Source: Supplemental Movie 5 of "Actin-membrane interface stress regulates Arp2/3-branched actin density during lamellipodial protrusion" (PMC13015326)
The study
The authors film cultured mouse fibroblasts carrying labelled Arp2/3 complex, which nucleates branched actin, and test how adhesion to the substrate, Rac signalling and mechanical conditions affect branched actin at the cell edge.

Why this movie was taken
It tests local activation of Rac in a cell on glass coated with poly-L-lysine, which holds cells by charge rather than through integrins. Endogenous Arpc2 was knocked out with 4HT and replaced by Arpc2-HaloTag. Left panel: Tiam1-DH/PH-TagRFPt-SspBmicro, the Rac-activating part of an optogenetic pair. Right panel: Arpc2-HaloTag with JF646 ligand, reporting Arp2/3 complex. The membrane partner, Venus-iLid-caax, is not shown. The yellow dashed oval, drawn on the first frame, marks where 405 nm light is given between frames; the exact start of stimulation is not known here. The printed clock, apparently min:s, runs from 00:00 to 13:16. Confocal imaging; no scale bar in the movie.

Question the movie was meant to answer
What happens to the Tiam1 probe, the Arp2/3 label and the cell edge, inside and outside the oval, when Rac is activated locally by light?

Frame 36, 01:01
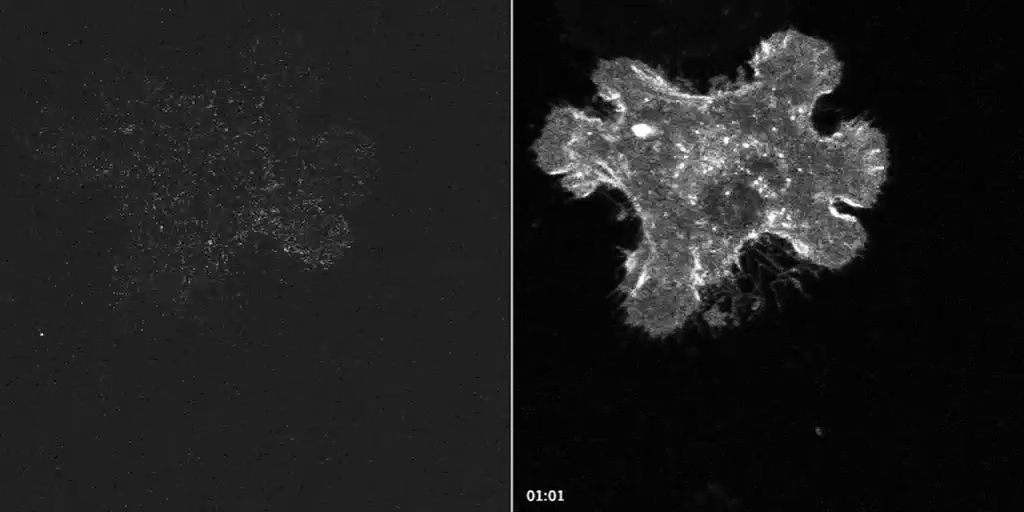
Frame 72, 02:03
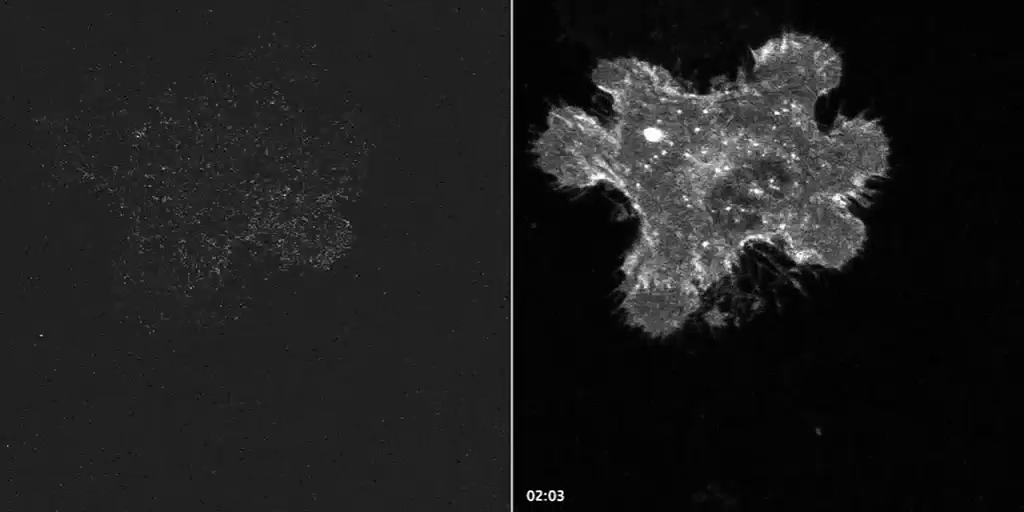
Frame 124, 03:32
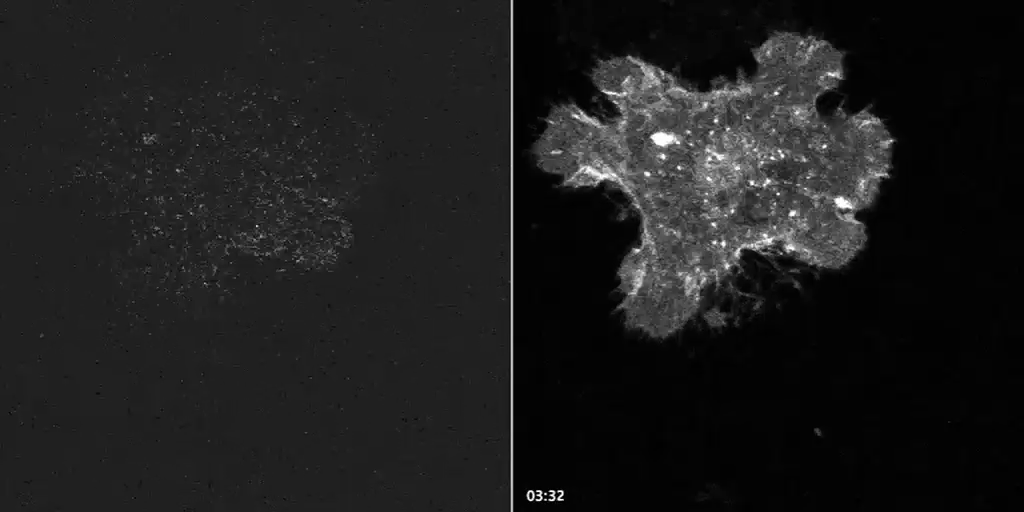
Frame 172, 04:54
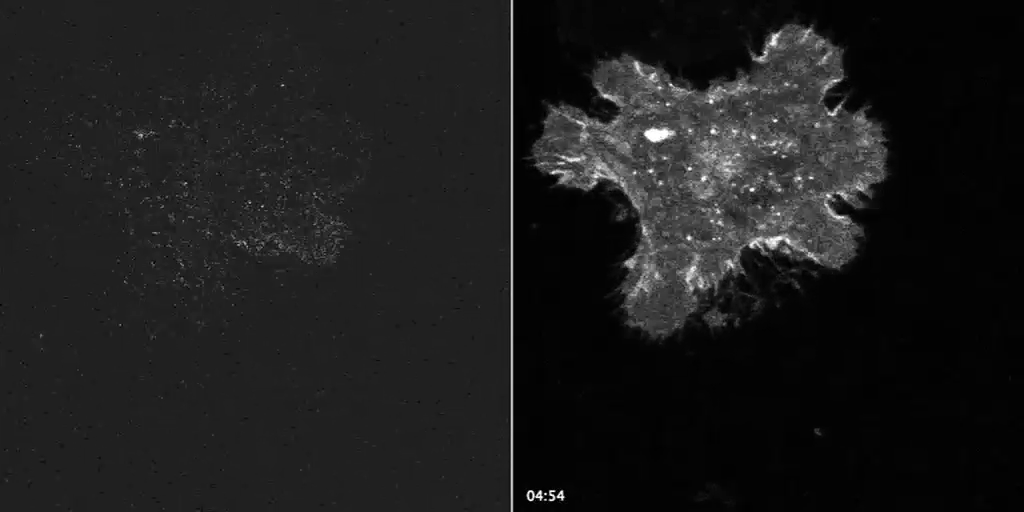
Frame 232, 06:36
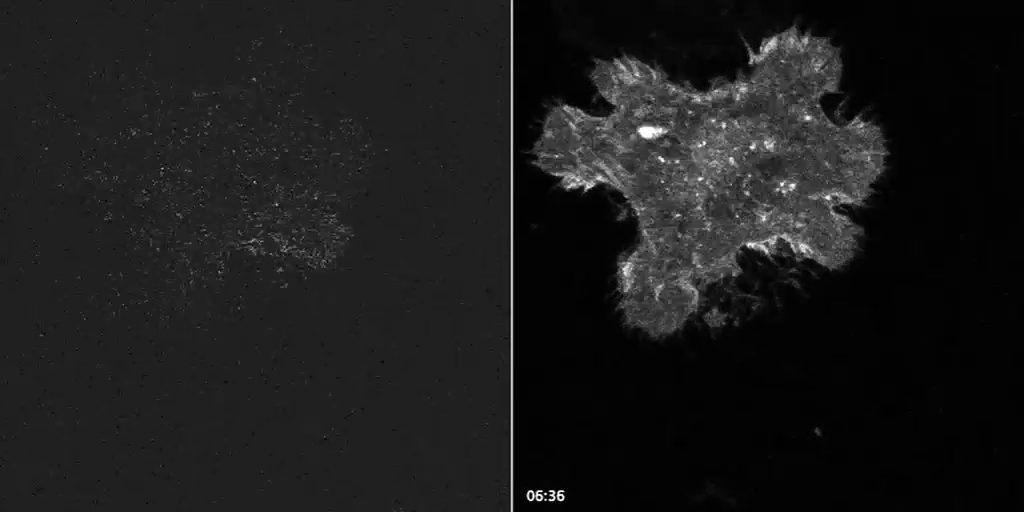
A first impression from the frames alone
Only some concave edges fill, and fibre-spanned ones do so whether lit or unlit. Seen: the lit bay, spanned by fibres from the first frame, ends shallower. The unlit distant cleft, which carries spikes and strands across it from about 04:09, also nearly fills. The left concave margin keeps a smooth arc with a thin Arp2/3 line and barely moves, the upper edge stays concave, and the upper-left notch ends open. The lit convex lobe does not advance. Inference: curvature alone does not predict advance, because the left arc is concave but static. Attached fibres or strands may serve as a track or scaffold for branched actin where integrin adhesion is weak, while the smooth arc may be held by a contractile cable. This would make edge history (fibres left by earlier retraction) a better predictor than Rac-activator recruitment. It refines the curvature idea in the summary.

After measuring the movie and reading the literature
Fibres do not predict which edge gaps fill
In this one cell, two of six inward-curving edge gaps were largely covered over 13 minutes, but two of the three gaps with the most strand signal stayed open and the gap that filled most began with the least, so strands did not predict filling here.

On poly-L-lysine this fibroblast is a star of rounded lobes with inward gaps between them. The first reader proposed that strands crossing a gap, perhaps left by earlier retraction, decide which gaps fill. Tests this needs but cannot get here are cutting strands, an unlit baseline, and myosin or F-actin imaging.

The unequal filling is real in this one cell. Two of six gaps were largely covered: the bay beside the illuminated lobe lost 48% of its open area and the distant right-hand cleft 80%. The left arc lost 10%, the upper edge about nothing, and the upper-left notch grew 11%; the lit lobe receded slightly. Drift was about a pixel or less.

The strand rule fails in the same cell. Of the three gaps with most strand signal at the start (gap above lit lobe 68%, bay 58%, notch 54%) only the bay net filled. Of the three with least, one filled, and it was the strand-poorest, the cleft at 14%. Its signal grew while it closed. The left arc, the reader's smooth control, has strands or debris beside it from frame 1. These fractions count any dim signal, so the fibre identity itself is unverified.

Some measurements lean the other way. At 12-20 pixels from the bay's starting edge, strand-rich pixels filled more often (0.68 vs 0.20 and 0.54 vs 0.12), but nearer the edge the sign reverses and the pooled value lies within shifted-map controls. In unlit Movie 7 dim signal predicts later filling (rho 0.43), though its 75 gaps come from one cell and dim signal may be thin lamella. Movie 9 (n = 9) and Movie 1 (n = 8) show no significant relation. A modest strand contribution therefore remains possible.

Light is also less clean than the wording suggests. Only 19% of newly covered bay pixels lie in the oval, although Tiam1 rises along the bay rim, so Rac may have helped there. It cannot explain the cleft, whose rim gained no Tiam1.

The paper says Rac activation does not drive robust protrusion on this surface. Its Figure 2E stills show both gaps shallower at the end, but the kymograph crosses the lobe and measures neither. The nearest opened work explains concave arcs by tension on adhesive patterns; whether that holds the left arc is untested.

Most likely these are ordinary local protrusion-retraction cycles, with possible Rac help in the bay; this cause is inferred. In this cell neither curvature nor strands sorts the gaps, and one cell with six gaps cannot support a replacement rule.

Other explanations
1. Fibres as track or scaffold, main determinant about 7%, minor contributor about 20%. For: the bay; in some distance bins strand-rich pixels filled more (bay 12-16 px 0.68 vs 0.20, 16-20 px 0.54 vs 0.12; cleft 12-16 px 0.91 vs 0.46); Movie 7 rho 0.43. Against: 2 of 3 strand-rich gaps did not net fill, and the strand-poorest filled most; five automatic gaps rho -0.10 (too few to exclude an effect); nearer the bay edge the sign reverses (4-8 px 0.60 vs 0.74; 8-12 px 0.46 vs 0.61) and the pooled value lies within shifted-map controls (0.11; null -0.18 to 0.30); left arc opposite (8-12 px 0.02 vs 0.31). Decisive test, cutting fibres, cannot be done.
2. Rac activator spreading past the oval helps the bay, about 35% as contributor. For: Tiam1 rises at the rim. Against: unlit cleft fills more; gap above lit lobe gains Tiam1 (6.2 to 10.0) without net fill; lit lobe recedes.
3. Contractile arc holds the left margin, about 40%. For: established for patterned cells. Untested: no myosin or F-actin imaged.
4. Segmentation, bleaching or drift artefact for bay and cleft, under 5%: three thresholds, normalised signal, small shift.

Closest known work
Nearest opened: PMC8391736 (passages): concave arcs between adhesion sites set by line and surface tension and NM II. Same: static concave arcs; differs: patterned adhesive substrate, no fibre test. PMC10482382 (opened, passages): crawling at convex, actin-cable pulling at concave fronts of epithelial colonies. PMC4167701 (opened, passages): lamellipodia advancing over filopodia shaft adhesions on fibronectin; integrin-based, about adhesion maturation. PMC13015326: source. PMC12527913 and PMC7511357: abstracts only, on curvature-dependent gap closure and bridging of matrix gaps. In 6 searches no paper tested strand-spanned versus strand-free gaps on poly-L-lysine. What is left as new: nothing established; only an untested question about strands.

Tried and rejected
First crop cut off the panel's left side; masks of a check discarded and redone. Movie 1's lower cleft as a fibre-free filling control: rejected, it oscillates and its deep part did not fill by the end. Movie 15 gaps: rejected as likely dim lamella. First cross-movie run crashed, repeated. Cleft local fibre value 0.27 equals its shifted-map median, so uninformative; the shifted-map null is crude.

